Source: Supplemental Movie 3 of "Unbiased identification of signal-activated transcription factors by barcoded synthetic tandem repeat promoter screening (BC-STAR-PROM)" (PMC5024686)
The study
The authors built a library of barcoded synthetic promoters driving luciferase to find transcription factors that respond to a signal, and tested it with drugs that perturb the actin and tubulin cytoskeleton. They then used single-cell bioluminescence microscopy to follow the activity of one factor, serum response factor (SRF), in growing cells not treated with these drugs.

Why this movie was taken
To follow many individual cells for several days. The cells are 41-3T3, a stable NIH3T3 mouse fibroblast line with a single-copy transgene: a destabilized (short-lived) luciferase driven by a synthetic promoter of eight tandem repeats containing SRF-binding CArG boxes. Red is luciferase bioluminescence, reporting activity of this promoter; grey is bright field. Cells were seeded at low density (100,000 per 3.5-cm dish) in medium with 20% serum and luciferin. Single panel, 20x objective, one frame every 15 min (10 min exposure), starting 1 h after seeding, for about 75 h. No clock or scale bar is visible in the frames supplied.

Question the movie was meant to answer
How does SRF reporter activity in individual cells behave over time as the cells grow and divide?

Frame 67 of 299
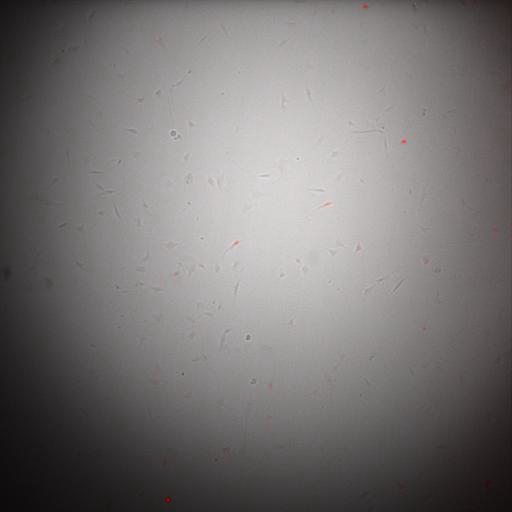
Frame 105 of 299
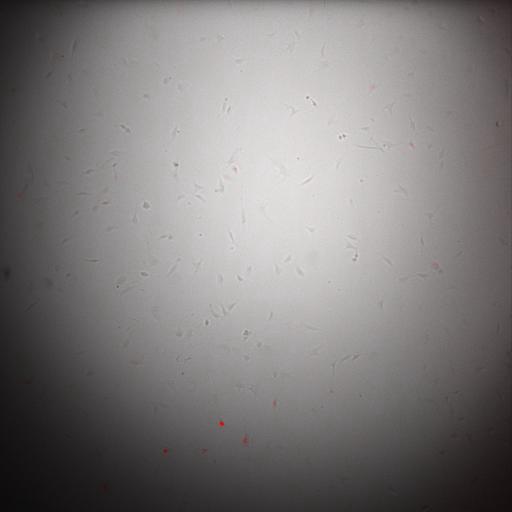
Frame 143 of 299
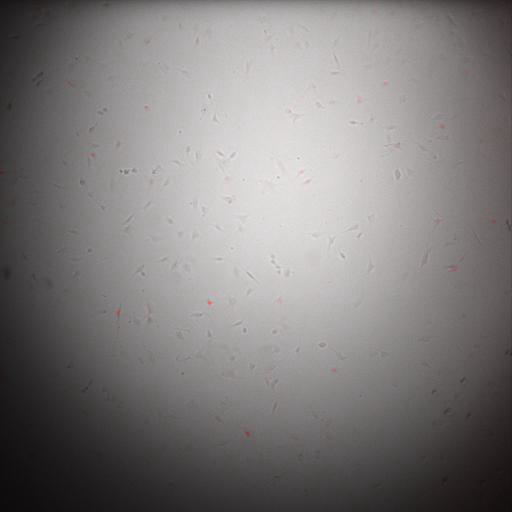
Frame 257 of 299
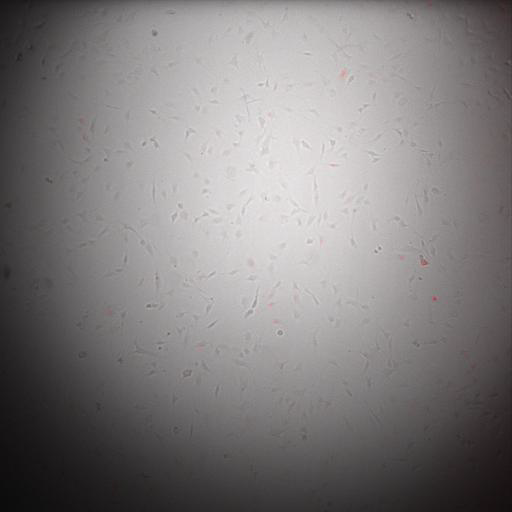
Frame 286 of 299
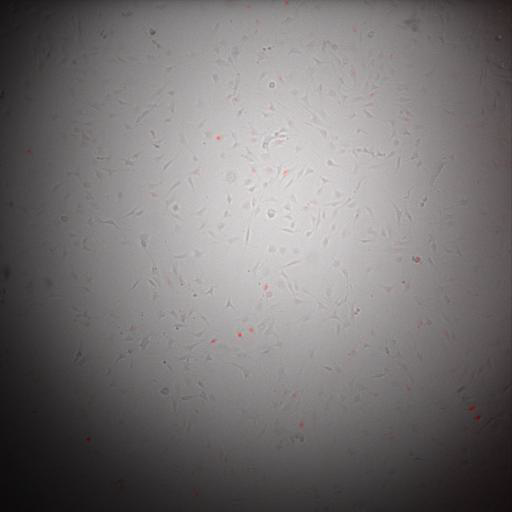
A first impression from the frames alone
Bursts can recur in one cell at about 4-6 h without an intervening division. The spindle goes dark and fires again with no division seen. The central cell brightens again about 4.5 h after its earlier peak. The repeat interval resembles the delay from division to burst. A slow refractory or negative feedback loop, for example SRF raising G-actin that recaptures MRTF, could set both times, with division merely resetting it (inference). There are few examples, so the matching intervals may be chance.

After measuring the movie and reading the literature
SRF reporter can flash again without cell division
One mouse fibroblast, followed frame by frame, switched a serum-response-factor reporter on again 3.75 hours after a first flash with no cell division in between, but pooled repeats in other cells showed no clear regular beat.

The finding has two parts: that a fibroblast can fire its SRF reporter again without dividing, and that a wait of 4-6 h reflects a feedback loop that also times the burst after division. The tests that would settle the second part, division-blocked cells and imaging of actin or MRTF, cannot be run on these movies.

The first part holds for one burst pair seen fully. The spindle near (116,320) fires three times, not twice: at frames 141, 156 and 175, with intervals of 3.75 and 4.75 h and rising brightness. Between the first two bursts the light falls to background while the elongated cell stays in view, neither rounding nor doubling. A neighbour does round up and split in the same field, so a division would probably have been seen. Between the second and third bursts, the reader's pair, the cell dims without going dark and the overlay hides its body for about two hours; a division there is unlikely but not excluded. One cell in movie 5 repeats after 5.0 h in a fixed position. Automatic tracking finds two or more peaks in 14 of 21 long tracks, mostly unchecked for division, and some mix neighbouring cells. The central cell is a poor example: its peaks are uneven and fall mostly in the serum period.

The second part is not supported. Six of 17 intervals fall in 4-6 h; the range is 2 to nearly 11 h, no more regular than random firing with a dead time (P=0.20), and the mean autocorrelation has no side peak. Some results lean the other way: 7 of 17 single-track autocorrelation maxima lie at 4.5-5 h, most of them weak, and burst positions recur above chance at 4-5 h in the main movie and in movie 6, though not in movies 4 or 5. The sample is small and favours short gaps, so a loose refractory effect remains possible. The G-actin mechanism is untested.

The source paper plots the repeats: several rows of Fig 4B carry separate bursts between one cytokinesis and the next, and the text notes a minor peak near 13 h beside the main one at 5-7 h. Irregular bursts of short-lived luciferase in NIH3T3 cells were known (PMC4547851). What is left as new is a handful of intervals.

Verdict: a real repeat, visible in the paper's own figure, best read as irregular bursting within the cycle.

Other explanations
1. Slow negative feedback or refractory loop setting about 4-6 h (15%). For: spindle 3.75 and 4.75 h, movie 5 cell 5.0 h, the clustering and pair-lag excesses above. Against: pooled intervals no more regular than random; movies 4 and 5 show no clear 4-6 h excess (4-5 h: 5 against 4.9 and 2 against 2.6; 5-6 h: 7 against 4.2 and 3 against 2.7). Actin and MRTF not imaged.
2. Hidden division between the second and third spindle bursts (10%). For: overlay hides frames 155-162, and the third burst would then fall at the paper's post-division delay. Against: one cell seen afterwards. It cannot explain the 141-to-156 repeat, where the cell is in view.
3. Different cells or sisters exchanging places (5% for the spindle; likely in some crowded tracks). Movie 5 near (320,62) has two lit cells; movie 4 near (190,296) is crowded. Against for the spindle: fixed position, shape followed.
4. Focus, compression or display artefact (5%). For: chroma blocks, repeated values, saturation. Against: smooth rises and falls over 10-20 frames, at different times in different cells.

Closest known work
Nearest: PMC5024686 (source; opened, passages and figures): same cells, repeats within a cycle plotted in Fig 4B. Left as new: only the measured intervals, which are few.
PMC4547851 (Mol Syst Biol 2015; opened, passages): NIH3T3 lines with single-allele short-lived luciferase; irregular repeated bursts; synthetic promoters have one long, nearly refractory-less silent interval (about 130 min). Same: reporter kind, cell line, repeated bursting. Differs: different promoters, no SRF synthetic promoter or division alignment in the passages read, shorter intervals.
PMC12813672 (J Cell Sci 2025; opened, passages): MRTF-SRF needed for cell-cycle progression; no single-cell burst timing in the passages read.
PMC4018493, PMC4963197 (not opened; abstract openings only): serum, Rho-actin and MRTF control.

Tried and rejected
Pair-lag analysis within 14 px: main movie excess at 4-5 h (4 against 0.8, spindle contributing) and 7-8.5 h (4 against 1.2); movie 5 at 3-4 h (7 against 2.6) and not 4-6 h; movie 4 none; movie 6 at 4-5 h (3 against 0.5, but 24 bursts). Not one consistent interval, many bins tested. Autocorrelation: no shared period in the mean; it does pick up the spindle (0.31 at 20 frames), which serves as a partial positive control. Hidden division by red-spot shape: spot stays single, but blocks limit it. High-gain views of movie 5 were overexposed and replaced by background-subtracted montages.

